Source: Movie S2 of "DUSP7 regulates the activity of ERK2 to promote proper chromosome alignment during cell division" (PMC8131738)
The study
The authors ask whether DUSP7, a dual-specificity phosphatase known to be selective for ERK1/2, has a role in mitosis in cultured human cells. They use siRNA knockdown, overexpression, inhibitors, and fixed and live imaging.

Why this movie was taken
It is the control for the live-imaging comparison with DUSP7 siRNA. It shows one representative HCT116 cell (human colorectal cancer line) expressing GFP-H2B, a fluorescent histone that marks chromatin, after transfection with control siRNA. Cells were synchronised with thymidine; imaging began six hours after release and ran for 18 hours at 37°C with a 20x air objective. This is the GFP channel alone, shown in greyscale (bright = GFP-H2B); Movie S1 is the bright-field channel. Single small cropped panel, 50 by 50 pixels. One image every 5 min, played at one image per second; the file repeats images, with about 23 distinct ones. No clock or scale bar is stated, and the clip's start time within the recording is not given.

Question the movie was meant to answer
How does the chromatin of a control-treated cell change in shape, brightness and position during division, and how long does this take?

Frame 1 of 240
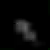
The chromatin of HCT116 cells is the system here, reported by GFP-H2B, a histone built into nucleosomes, so the signal follows where the DNA is and how tightly it is packed. In a normal division, condensin and mitotic histone modifications compact the chromosomes once CDK1-cyclin B is active, and the nuclear envelope breaks down. The spindle then gathers the chromosomes into a metaphase plate, and when every kinetochore is attached, the checkpoint lets APC/C trigger sister separation. Compaction concentrates the histone, so mitotic chromatin should look smaller and brighter than an interphase nucleus. DUSP7 dephosphorylates ERK1/2; this control-siRNA cell keeps its DUSP7 and sets the normal timing against which the knockdown is judged.

At the start the chromatin is probably still in a nucleus, in interphase or prophase: the GFP-H2B is dim and broad, with no compact bar or pair of bright masses. Compression has barely resolved this opening image, so the blocky two-part outline is no evidence for two nuclei, and its evenness does not show that the chromatin is decondensed. One nucleus is the simplest reading. Thymidine release makes late S or G2, or entry into mitosis, plausible, but H2B alone cannot show that.

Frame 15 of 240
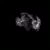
The chromatin has left its compact nuclear outline and is probably in late prophase or early prometaphase. Before this frame the GFP-H2B belonged to a single kidney-shaped nucleus with mottled texture and an indentation on one side; its sharpening over that time is compression detail filling in, not condensation. The mottling could be early prophase, and the companion bright-field film (Movie S1), apparently of the same cell, supports this: the cell is already largely rounded, with a tapered tail.

One 5-min step later the GFP-H2B forms two uneven, thread-textured clumps joined by a faint arc around a dim centre, spread more widely than the nucleus had been. The chromatin has also shifted, but in bright field the whole cell rounds up and moves in roughly the same direction, so movement explains the change of place, not the new pattern. Chromosomes condensing at the nuclear edge, or arranged around a clearing just after envelope breakdown, would give such a hollow layout; H2B cannot say whether the envelope is still there. The chromatin is not yet brighter overall, so compaction is only beginning. Anaphase is unlikely, because no metaphase plate came first.

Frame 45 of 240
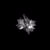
The chromatin has clearly begun mitotic compaction and is probably in prometaphase, or late prophase. In a single 5-min step of cell time, the GFP-H2B drew into an area about 15% smaller, its mean brightness rose by about 40%, and its brightest foci rose most. The arc around a dim centre is gone, and bright clumps with uneven, projecting edges now lie closer together across a dim seam. Packing the same histone into less space would produce this pairing of smaller and brighter, as expected when CDK1-cyclin B drives condensin to compact the chromosomes. A focus change could add to the brightness; rounding is a less likely cause, because the cell was already round in the companion bright-field film (Movie S1).

The clumps approached rather than separated, which argues against anaphase, and no single straight bar marks a metaphase plate. If the envelope has broken down, microtubules may already be gathering the chromosomes. In other human cells, actomyosin on the envelope remnants also contracts within about 6 min of breakdown and pulls scattered chromosomes together (PMC6634967), which fits this speed; H2B shows neither force. The projections are too coarsely sampled to call individual chromosome arms.

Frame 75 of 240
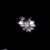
The chromosomes are probably still in prometaphase, compacting further and being gathered by the spindle. Over 5 min of cell time the GFP-H2B drew into a slightly smaller area, mainly by losing its longest outlying projections. Its brightest foci became larger and brighter, and signal now bridges the dim seam, joining the two clumps into one irregular, open-sided cluster. Chromosomes drawn inward by kinetochore microtubules and motors would give this change, though H2B shows neither the spindle nor the attachments.

Two bright regions now lie on opposite sides, but the chromatin between them and the lack of a preceding plate argue against anaphase. In other human cells, early prometaphase chromosomes often form a rosette around the young spindle, held mainly by lateral kinetochore attachments (PMC5832872), and a tilted rosette could look like this; at this resolution that is a guess. With no straight bar yet, alignment is probably unfinished. The new faint patch at the field's edge is most likely a neighbouring nucleus.

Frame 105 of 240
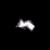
The spindle has probably gathered most chromosomes into a forming metaphase plate, placing this cell in late prometaphase or early metaphase. Over 5 min of cell time, the separate GFP-H2B foci merged into one continuous, much brighter band. It is still about as long as the earlier cluster but roughly 30% narrower, and the outlying clumps on one side have almost gone. Narrowing along one axis is what congression toward the spindle equator should produce, as kinetochore microtubules and chromokinesins move chromosomes into line. Chromosomes stacking through the depth of a plate seen edge-on, as well as compaction, would add brightness; the brightest parts are saturated, so compaction cannot be gauged from them.

The band is bent and uneven, with fainter signal at one end and along one side, perhaps chromosomes not yet aligned, or a tilted plate. The single joined mass confirms that the earlier two bright regions were not anaphase sets. If kinetochores remain unattached, the checkpoint should still restrain APC/C, but H2B cannot show this.

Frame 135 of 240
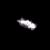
The chromosomes have straightened into a more recognisable metaphase plate, seen roughly edge-on, with alignment perhaps still incomplete. Over 5 min of cell time, the bend in the GFP-H2B band opened out as one arm came into line with the other, leaving a single oblique bar of similar length. Balanced kinetochore pulling and polar ejection forces toward a common equator would produce this, though a turn of the spindle could also make a curved plate look straighter.

A fainter fringe persists along one flank and short projections remain at the ends. These may be chromosomes still congressing, arms extending from the plate, or part of a tilted plate out of focus. The small dim spots within the bar do not form a continuous gap, so they are not evidence of sister separation. Chromatin has now stayed compact and unseparated for about 15 min since the first clear condensation, consistent with the checkpoint still holding back APC/C, although H2B cannot report that directly.

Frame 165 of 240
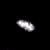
The chromosomes are still held together in a metaphase plate, and the stragglers have probably largely joined it. Over 5 min of cell time, the GFP-H2B bar kept its oblique orientation but became slightly shorter and more even in width. The thin projection at one end was drawn in or lost from view, and the faint fringe along one flank gave way to brighter signal continuous with the bar. Final congression would produce this, although a small turn of the plate could also bring the fringe into line.

The bar's bright core is also broader and less uniformly intense. A slight tilt or focus change fits better than decondensation, since the outline stays compact and the plate also loses its sharp contrast in the companion bright-field film (Movie S1). A notch cuts in from one flank near one end, but no gap runs along the bar's length, so sister separation cannot be called. Chromatin has now been condensed and unseparated for roughly 20 min, so cohesin probably still holds the sisters together.

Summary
Dividing cells compact their chromosomes and align them on a spindle so that each daughter receives one full set. GFP-H2B reports where the chromatin is and how densely it is packed, but not the spindle, checkpoint or cohesin. The file holds each 5-min image for about 30 frames, so it contains eight images spanning 35 min. This control cell began with dim, broad chromatin in one kidney-shaped nucleus, in interphase or early prophase (frame 1, blurred at first by compression). By 5 min it had become hollow clumps joined by an arc, probably late prophase or early prometaphase (frame 15). By 10 min it was smaller and brighter with projecting edges (frame 45), which fits mitotic condensation. By 15 min the spindle was probably gathering the chromosomes into an irregular, open-sided cluster (frame 75). They merged into a bent band by 20 min (frame 105), straightened into a plate by 25 min (frame 135), and formed a more even bar by 30 min (frame 165). By 35 min (frame 195) the chromosomes were in anaphase, as two well-separated parallel sets of nearly equal total signal. The clip ends there, without telophase, decondensation or completed cytokinesis.

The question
The movie answers most of the question. Chromatin went from dim and broad (frame 1) to compact, bright clumps (frame 45), a cluster (frame 75), a bent band (frame 105), an oblique plate (frames 135 and 165) and two sets (frame 195). Its area roughly halved from the first nucleus to the plate and its mean brightness rose a little over twofold, while total signal changed little. This favours repacking of the same histone over new signal, although the plate is partly saturated, so the brightness change is a minimum. It stayed near one place after an early shift that the whole cell shared in the companion bright-field film (Movie S1), until the sets moved apart. Clear condensation to a forming band took about 10 min, and to a straight plate about 15 min. Anaphase began between 30 and 35 min, which is 20-25 min after the first clearly condensed image and at most 35 min after the opening nucleus. The time of envelope breakdown is not visible, and mitotic exit is not recorded. The knockdown example (Movie S4), with the same frame holding, takes about 100 min from an intact nucleus to two sets; that is one cell against one.

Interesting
1. Chromatin lay along one flank and at the ends of the plate in frame 135, was largely incorporated by frame 165, and the sets had separated one image later. A few chromosomes may have congressed late, with anaphase following within about 10 min. Confidence is moderate, because tilt could mimic this. Confocal stacks with a kinetochore marker and Mad2 imaging would test it.

2. The cluster in frame 75 had two bright foci on opposite sides joined by dimmer chromatin. It could be a tilted prometaphase rosette around the young spindle, as seen in other human cells (PMC5832872), with the foci marking where the ring is seen edge-on. Confidence is low. Imaging with a live tubulin dye in three dimensions would show whether a spindle runs through the centre.

3. The plate kept nearly the same oblique orientation from frame 135 to frame 165, and the sets then separated almost at right angles to it, nearly as far apart as the plate had been long. Movie S1 shows the cell lengthened along that axis with a shallow waist. The spindle axis was therefore probably set by the time the plate straightened, at least 5 min before anaphase. Confidence is moderate, from one cell. Tracking the spindle poles and plate angle in many cells, including on patterned adhesion, would test it.

